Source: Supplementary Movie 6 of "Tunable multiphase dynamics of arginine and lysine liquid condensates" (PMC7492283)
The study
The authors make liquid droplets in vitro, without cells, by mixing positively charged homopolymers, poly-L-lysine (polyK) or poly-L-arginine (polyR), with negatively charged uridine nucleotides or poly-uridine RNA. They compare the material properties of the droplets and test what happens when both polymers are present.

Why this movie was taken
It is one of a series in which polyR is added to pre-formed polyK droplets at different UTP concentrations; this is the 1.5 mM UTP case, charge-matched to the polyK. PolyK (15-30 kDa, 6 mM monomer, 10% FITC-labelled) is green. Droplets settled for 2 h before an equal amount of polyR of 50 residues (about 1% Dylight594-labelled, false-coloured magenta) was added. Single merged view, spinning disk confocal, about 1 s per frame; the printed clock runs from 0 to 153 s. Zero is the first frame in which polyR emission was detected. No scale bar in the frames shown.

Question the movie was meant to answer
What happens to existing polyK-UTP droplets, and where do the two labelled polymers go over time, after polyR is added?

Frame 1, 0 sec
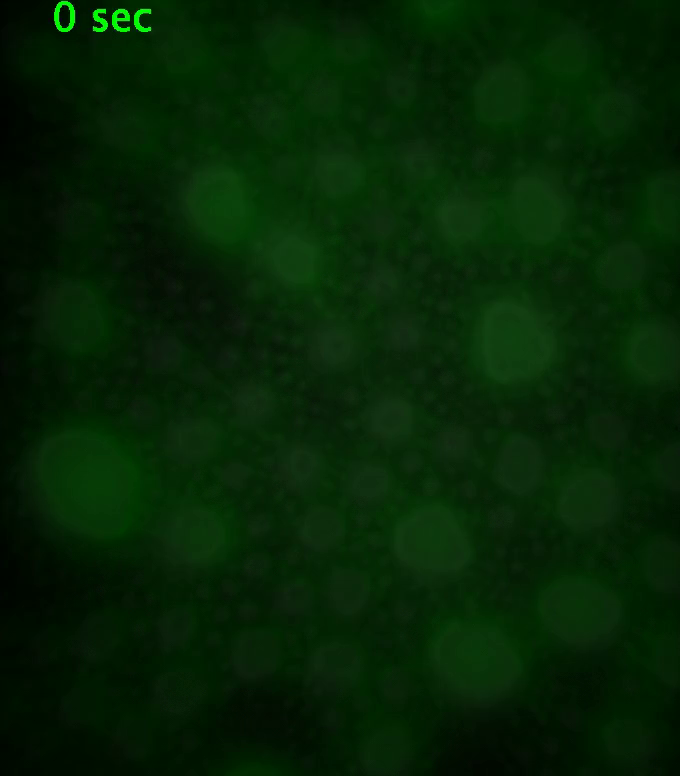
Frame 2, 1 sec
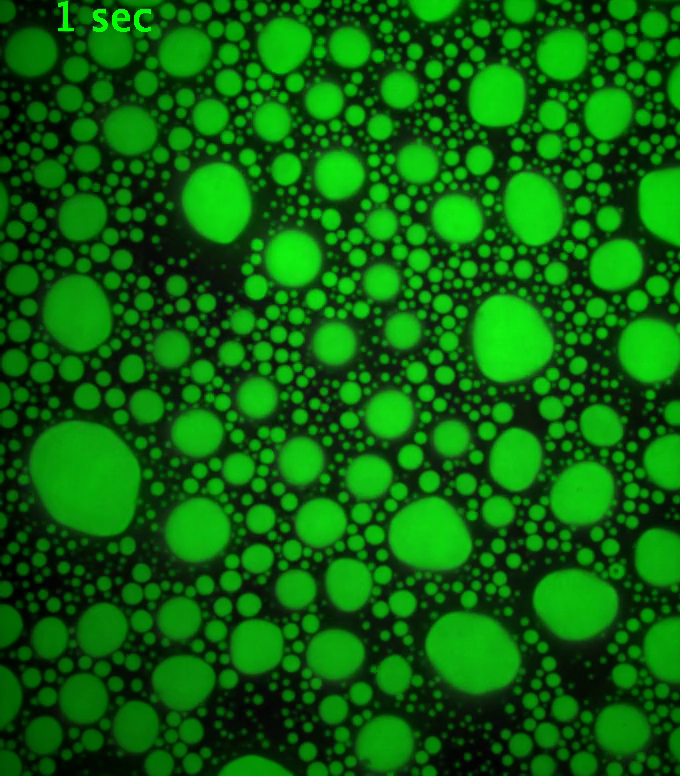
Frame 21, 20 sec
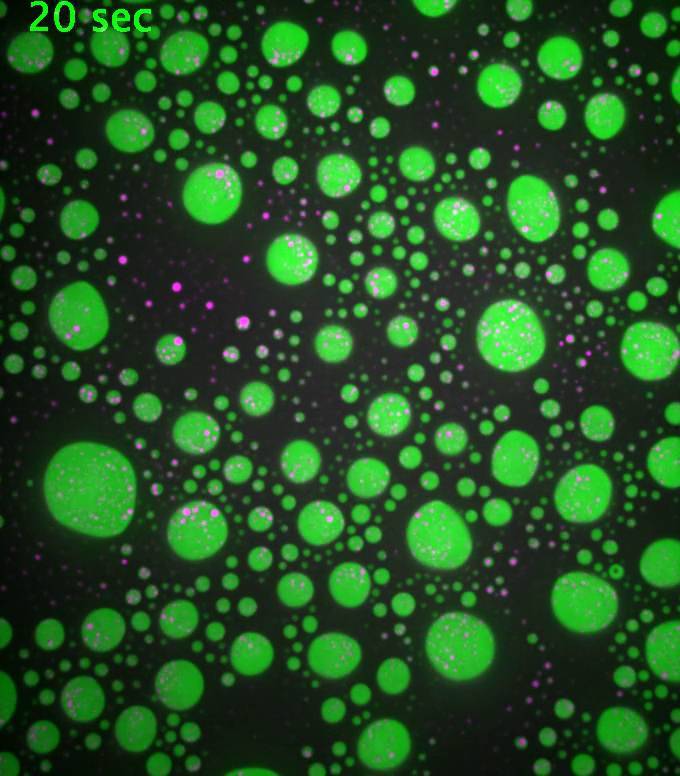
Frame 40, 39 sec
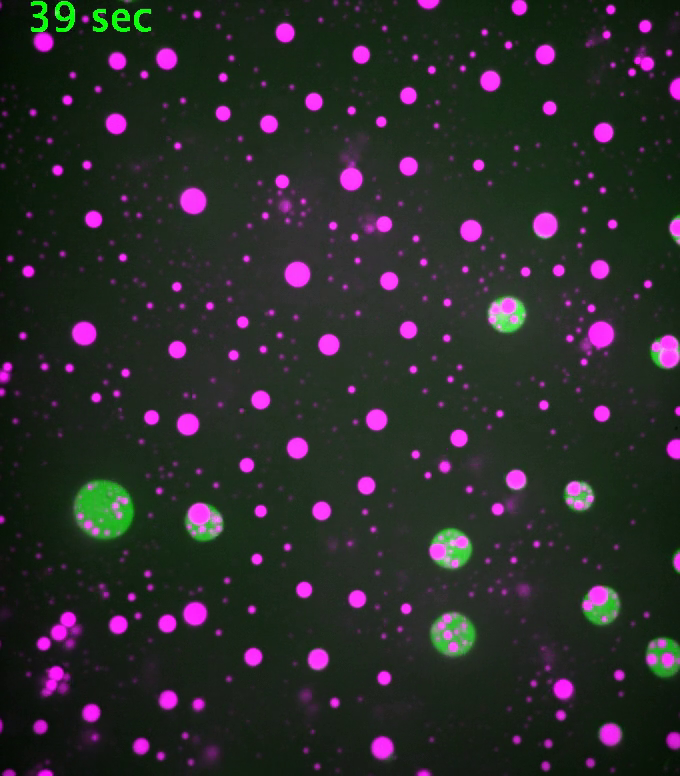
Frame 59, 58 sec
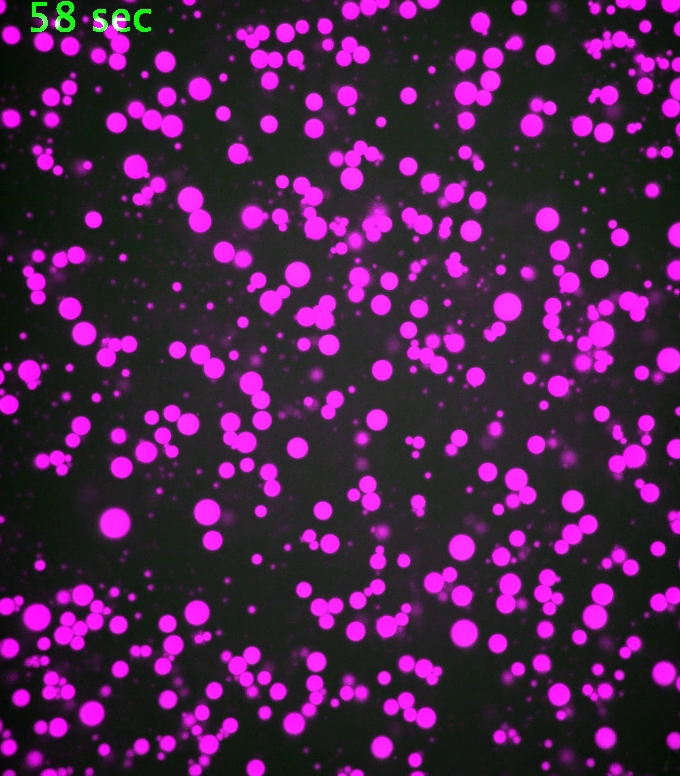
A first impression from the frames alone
The first polyR puncta seem to appear, fade from the plane, then return, rather than growing steadily. Frames: at 8 s the large droplet in the lower right half holds a dense group of bright puncta. At 13 s it shows only weak ones, and at 17-21 s distinct puncta are spread through it. The largest droplet shows clear puncta at 13 s, looks nearly smooth at 17 s and is finely speckled again at 20 s. Early puncta are grouped off-centre, and the occupied part of the droplet changes between samples. Inference: steady nucleation and coalescence would give fewer, larger inclusions without a gap. The first inclusions may sink below the plane, be carried by internal flow (for example Marangoni flow from uneven polyR arrival), or redissolve in excess polyK before a second wave nucleates. The notes describe only growth and merging.

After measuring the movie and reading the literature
Inclusions move inside dissolving polymer droplets
When polyarginine invades liquid polylysine-UTP droplets, the first specks of the new phase travel across the droplet at several pixels per second, and in 9 of the 12 largest droplets their signal in the imaged slice falls by a third or more and then returns.

The movie follows polyarginine taking over droplets of polylysine and UTP. What cannot be tested comes first: a single slice without tracers or depth cannot show where specks go out of plane, or what drives them.

The first reader saw the first polyarginine specks appear, fade and return. Frame by frame this is mostly right. In 9 of the 12 largest droplets the speck signal falls by more than 35% and recovers; 3 do not show it. In the lower-right droplet it falls 58% between frames 10 and 14; in the largest, 43% between frames 14 and 19. Specks are never absent in these two. When the largest droplet was called smooth, they were crowded to its right.

The specks move. In the largest droplet they appear near the lower edge and spread upward within about five seconds. Across twelve droplets average motion is outward, changes sign when frames are matched backwards, and is near zero for frames six apart. Individual matches are weak, so only the average is secure. Droplet edges remain similarly sharp.

Are specks carried out of the slice, or do they dissolve? The evidence is split. Pooled falling frames lose total polyarginine without extra brightening between specks, which favours transport. Of seven dipping droplets read individually, three lose total signal, but four do not, and there the liquid between specks brightens. I favour transport at about 65% and keep redissolution at about 22%.

The fall and return also occurs at 3 and 4 mM UTP, in 8 of 8 large droplets each, although fixed masks inflate the depth. Reversal confirms motion at 4 mM but not clearly at 3 mM, where moving bands are visible by eye. With pU10, inclusions sit still and 8 of 8 droplets dip by 8% or less. Published viscosities are about tenfold higher for pU10, but a single central inclusion is a poor tracer.

If the scale matches Movie 8, speeds approach 1 micrometre per second, far faster than gravity could give. A surface-tension difference of a few micronewtons per metre would suffice. That driver is inferred; the addition itself or bulk-driven flow remain open.

The source paper reports nucleation and polylysine release; in the passages and Figures 5 and 6 I opened, this motion is neither described nor plotted. Supplementary pages were searched only as text. The nearest opened paper shows Marangoni flow in protein droplets under dissolving gradients. What is left as new is a competing polymer phase moving inside its host during inversion. Tracer beads, fast z-stacks and gentle addition would decide.

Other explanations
1. Redissolution then a second nucleation (about 22% as main cause of the dip). For: 4 of 7 dipping droplets keep or gain total polyR while the matrix rises; many small puncta appear later. Against: 3 of 7 lose total polyR, and pooled falling frames show no extra matrix rise.

2. Sinking under gravity (<3%). A Stokes estimate for a 0.5 um inclusion at 0.4 Pa s with 100 kg/m3 density excess gives about 0.1 nm/s (inference).

3. Focus or stage change (about 3%). Edge sharpness 0.92-1.06 and dips at different frames.

4. Coalescence only (about 5%). It would not lower summed in-plane signal and bring it back; it dominates later.

5. As the driver: flow imposed by the addition of polyR, about 25%. Against: droplets stay almost in place and neighbours differ. Not excluded, especially at the start.

6. As the driver: diffusiophoretic or other bulk-driven flow, about 20%. Not separable here.

7. Compression or colour clipping. Green saturation is under 0.1% of pixels, but red/blue reach 255 from frame 10 and their saturated area was not measured; clipping would mute bright puncta but not produce motion that reverses with time.

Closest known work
Nearest: PMC11082165 (opened by keyword), Phase-separated droplets swim to their dissolution, 2024. Same: chemical gradients that favour dissolution drive internal Marangoni flow in condensates of about 0.1-1 Pa s. Differs: BSA, pH or solute gradients, added tracers, no second liquid phase nucleating in the host. Left as new: motion of inclusions of a competing polymer phase during coacervate inversion, with a transient dip in their in-plane signal.

PMC8560906 (opened by keyword), Sustained enzymatic activity and flow in crowded protein droplets, 2021: internal flow about 0.1 um/s, Marangoni or bulk diffusiophoretic; enzymatic drive, single phase.

PMC4756681 (opened by keyword), 2016: polylysine-DNA coacervates in an electric field; vacuoles nucleate, grow and are expelled in cycles. Differs: external field, expulsion.

PMC12232295 (abstract opening only): UTP/pLL/R10 multiphase coacervates, wetting control; not opened.

None of the 8 searches returned an inversion paper describing moving inclusions; they match titles and abstracts only.

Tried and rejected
Rejected: focus change, sinking (estimate), coalescence alone. Not rejected: redissolution as a contributor, since total polyR is flat or rising in 4 of 7 dipping droplets. Raw patch correlation failed to separate from its null well (0.72 against 0.68), so time reversal and gap controls were used. Periodic pulsing in Movie 8: only 1 of 14 droplets; mean pairwise correlation 0.07, range -0.53 to 0.83; that droplet's edge sharpness is low and falling. Not done: Movie 11, the reverse-addition movies, particle tracks over many frames, and viewing supplementary pages.

